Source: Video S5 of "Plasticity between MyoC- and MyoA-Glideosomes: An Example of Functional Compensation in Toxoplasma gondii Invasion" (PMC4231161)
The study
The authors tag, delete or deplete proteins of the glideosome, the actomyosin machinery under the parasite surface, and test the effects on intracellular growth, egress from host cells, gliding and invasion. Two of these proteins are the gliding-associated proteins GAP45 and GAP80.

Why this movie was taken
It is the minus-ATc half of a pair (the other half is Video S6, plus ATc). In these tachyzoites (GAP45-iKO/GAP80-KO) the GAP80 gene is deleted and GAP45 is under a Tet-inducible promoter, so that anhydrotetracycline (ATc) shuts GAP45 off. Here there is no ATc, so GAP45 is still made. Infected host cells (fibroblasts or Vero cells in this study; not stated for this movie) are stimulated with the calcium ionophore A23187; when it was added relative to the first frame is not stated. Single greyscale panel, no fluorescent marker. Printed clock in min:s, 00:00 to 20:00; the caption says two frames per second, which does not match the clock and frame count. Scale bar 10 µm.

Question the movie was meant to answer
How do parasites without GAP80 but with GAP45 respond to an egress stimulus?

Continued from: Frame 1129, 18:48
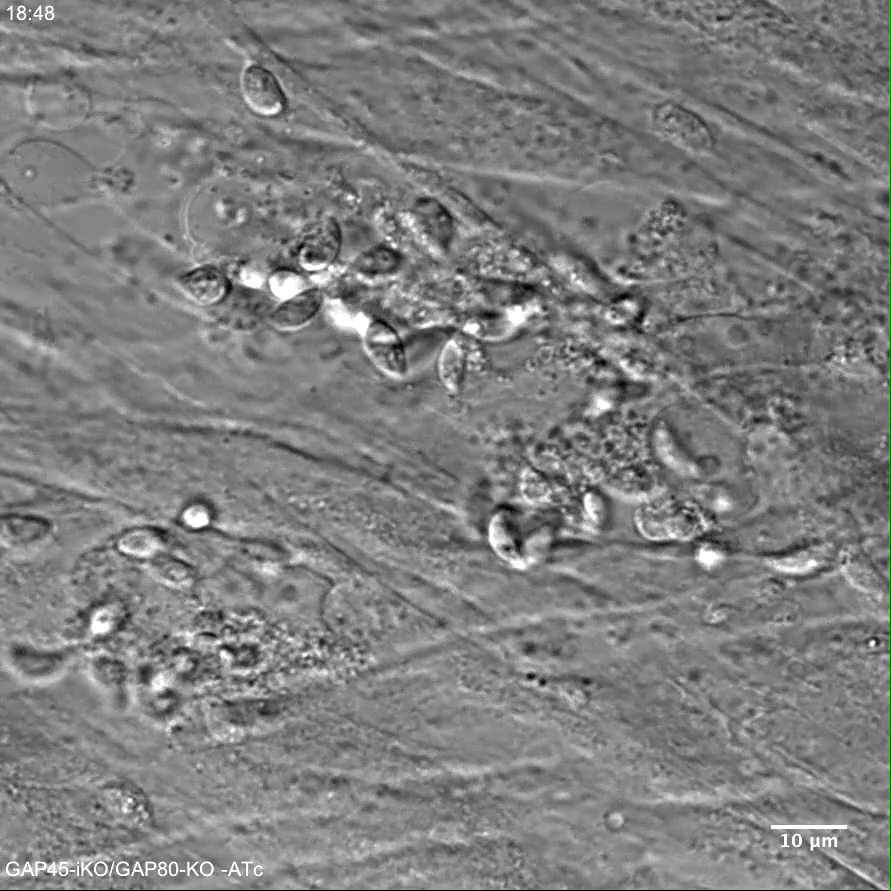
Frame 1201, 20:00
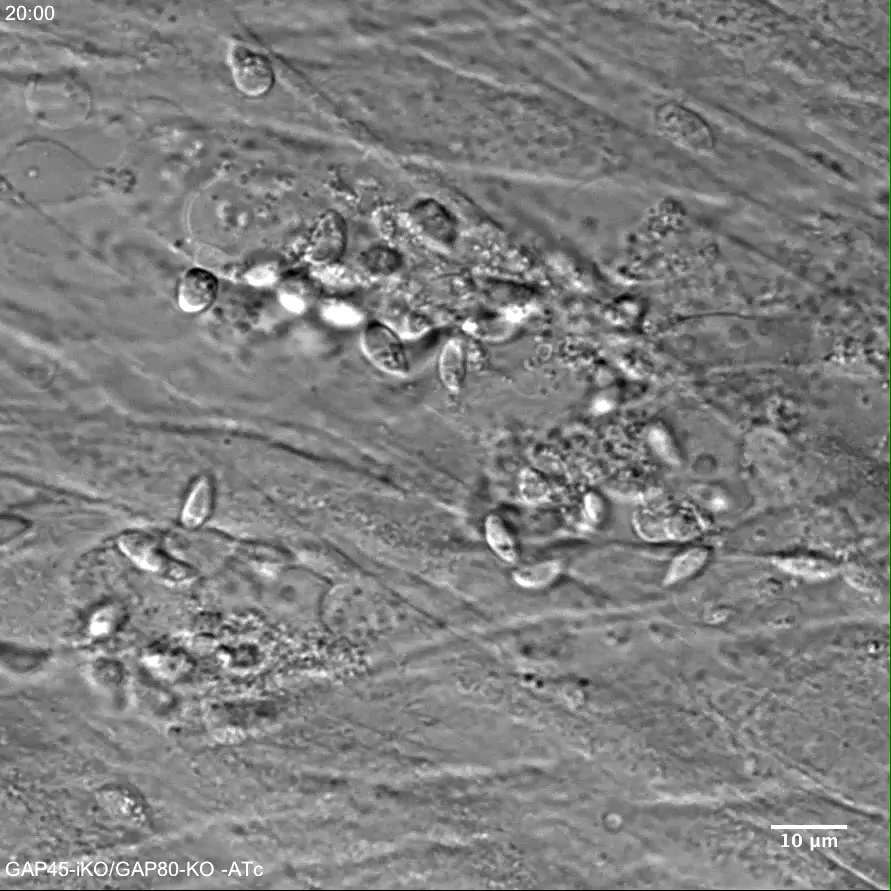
By 20:00 the tachyzoites are out of their vacuoles but still mostly clustered, and many continue to generate force. The cell above the lower-left vacuole is still twirling clockwise at about 14 s per turn. It has spun without stopping for more than 13 minutes and more than five times faster than at 8-10 minutes. Its neighbour lifts by about 19:06 and lies down again by about 19:54, so the two keep independent rhythms. In the upper-left rosette, the lower parasite rises out of focus by 19:12 and sweeps beneath its siblings, while the far-right straggler tips from end-on to flat by 19:00 and stays.

The freed leader slows, shifting only 2-3 µm, and two parasites beyond the lower-left group creep outward by a similar distance.

Overall, parasites making GAP45 without GAP80 can open their vacuoles and move after ionophore, probably using GAP45-anchored MyoA. Motor output lasts to the end of the movie, so attachment and traction look like better explanations for the poor dispersal than exhaustion. Whether GAP80 loss contributes needs a GAP80-positive control; GAP45's requirement needs the +ATc pair.

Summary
Raised calcium makes intracellular *Toxoplasma* tachyzoites secrete micronemes, whose perforin-like protein damages surrounding membranes and whose adhesins couple to the actomyosin glideosome. At 00:00 these GAP80-lacking, GAP45-expressing parasites were packed in vacuoles inside extended fibroblast-like host cells. A rounded body bulged from the central vacuole from 02:18-02:30. The vacuole below it burst first, rearranging from 02:42 and releasing parasites by 03:21. The upper-left vacuole had parasites over its upper edge by 04:15 and the lower-left had a raised one by about 04:21; the lower-left was still releasing at 14:48-15:18. Host cytoplasm turned granular, nuclei stood out and smooth blebs swelled, consistent with membrane damage from parasites, ionophore or both.

Released parasites mostly stayed in rosettes, circling on fixed inner ends, probably driven by GAP45-anchored MyoA against a tether. One above the lower-left vacuole twirled one way for over 13 minutes, speeding up from about 75-80 s to about 12-15 s per turn. Few escaped: one left the upper-left rosette by 11:36, and a pair travelled at 11:45-12:33. The leader advanced to 13:24, stalled, then slid another 7-8 µm at 17:54-18:48, at only 0.1-0.25 µm/s; one brief burst in the chain at 07:27-07:33 reached about 1 µm/s. At 20:00 most parasites remained near their original vacuoles, many still active.

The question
Tachyzoites lacking GAP80 but making GAP45 do respond to the egress stimulus: intact vacuoles at 00:00 have opened into separate parasites by 06:09, with changing postures at 09:27 and 13:48 and a few cells well clear at 20:00. GAP80 is therefore not essential for starting egress, opening vacuoles or powering movement.

This movie alone does not show whether the response is normal or needs GAP45, but its companion movies help. With ATc (Video S6), parasites also become distinct inside opened-looking vacuoles by about 03:20-05:00, yet stay in place to nearly 15:00; the area that changes over 6 s is mostly about 1-20 µm², against about 180-420 µm² after the burst here. Losing GAP45 in this background therefore largely abolishes movement. In GAP45-iKO parasites with GAP80 and without ATc (Video S3), vacuoles burst at about 03:30-04:10, activity is similar, and many parasites are also still clustered at 10:00. Slow dispersal thus need not reflect GAP80 loss. Each condition is a single field and the ionophore addition times are unknown, so small differences cannot be judged.

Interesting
1. One parasite twirls clockwise in this view without stopping and gets more than five times faster over the movie (08:00 to 20:00). In other work tachyzoites twirl clockwise, upright on their posterior ends (PMC3906025). Speeding up could mean rising motor output or a loosening basal hold. I am confident of the one-way rotation and the acceleration, less so of the cause. A calcium sensor and a labelled basal end, in parental, GAP80-KO and complemented parasites, would separate these; because MyoC and GAP80 sit at the basal pole, twirling rate is worth comparing.

2. The freed leader stalls for minutes, then slides again, while a tethered cell spins throughout. This favours intermittent traction over exhausted motors, though a second calcium or secretion pulse in the leader is possible. I am fairly confident of the restart, less so of the explanation. Imaging parasites with a calcium sensor on clean, coated substrates would help.

3. Vacuoles respond minutes apart, and compact, parasite-sized bodies near the upper right and lower left barely change through 20:00. If these are small vacuoles, readiness for egress may depend on vacuole age or ionophore access. Their identity is uncertain. Parasite and vacuole-membrane markers, with egress time scored against parasite number, would test it.

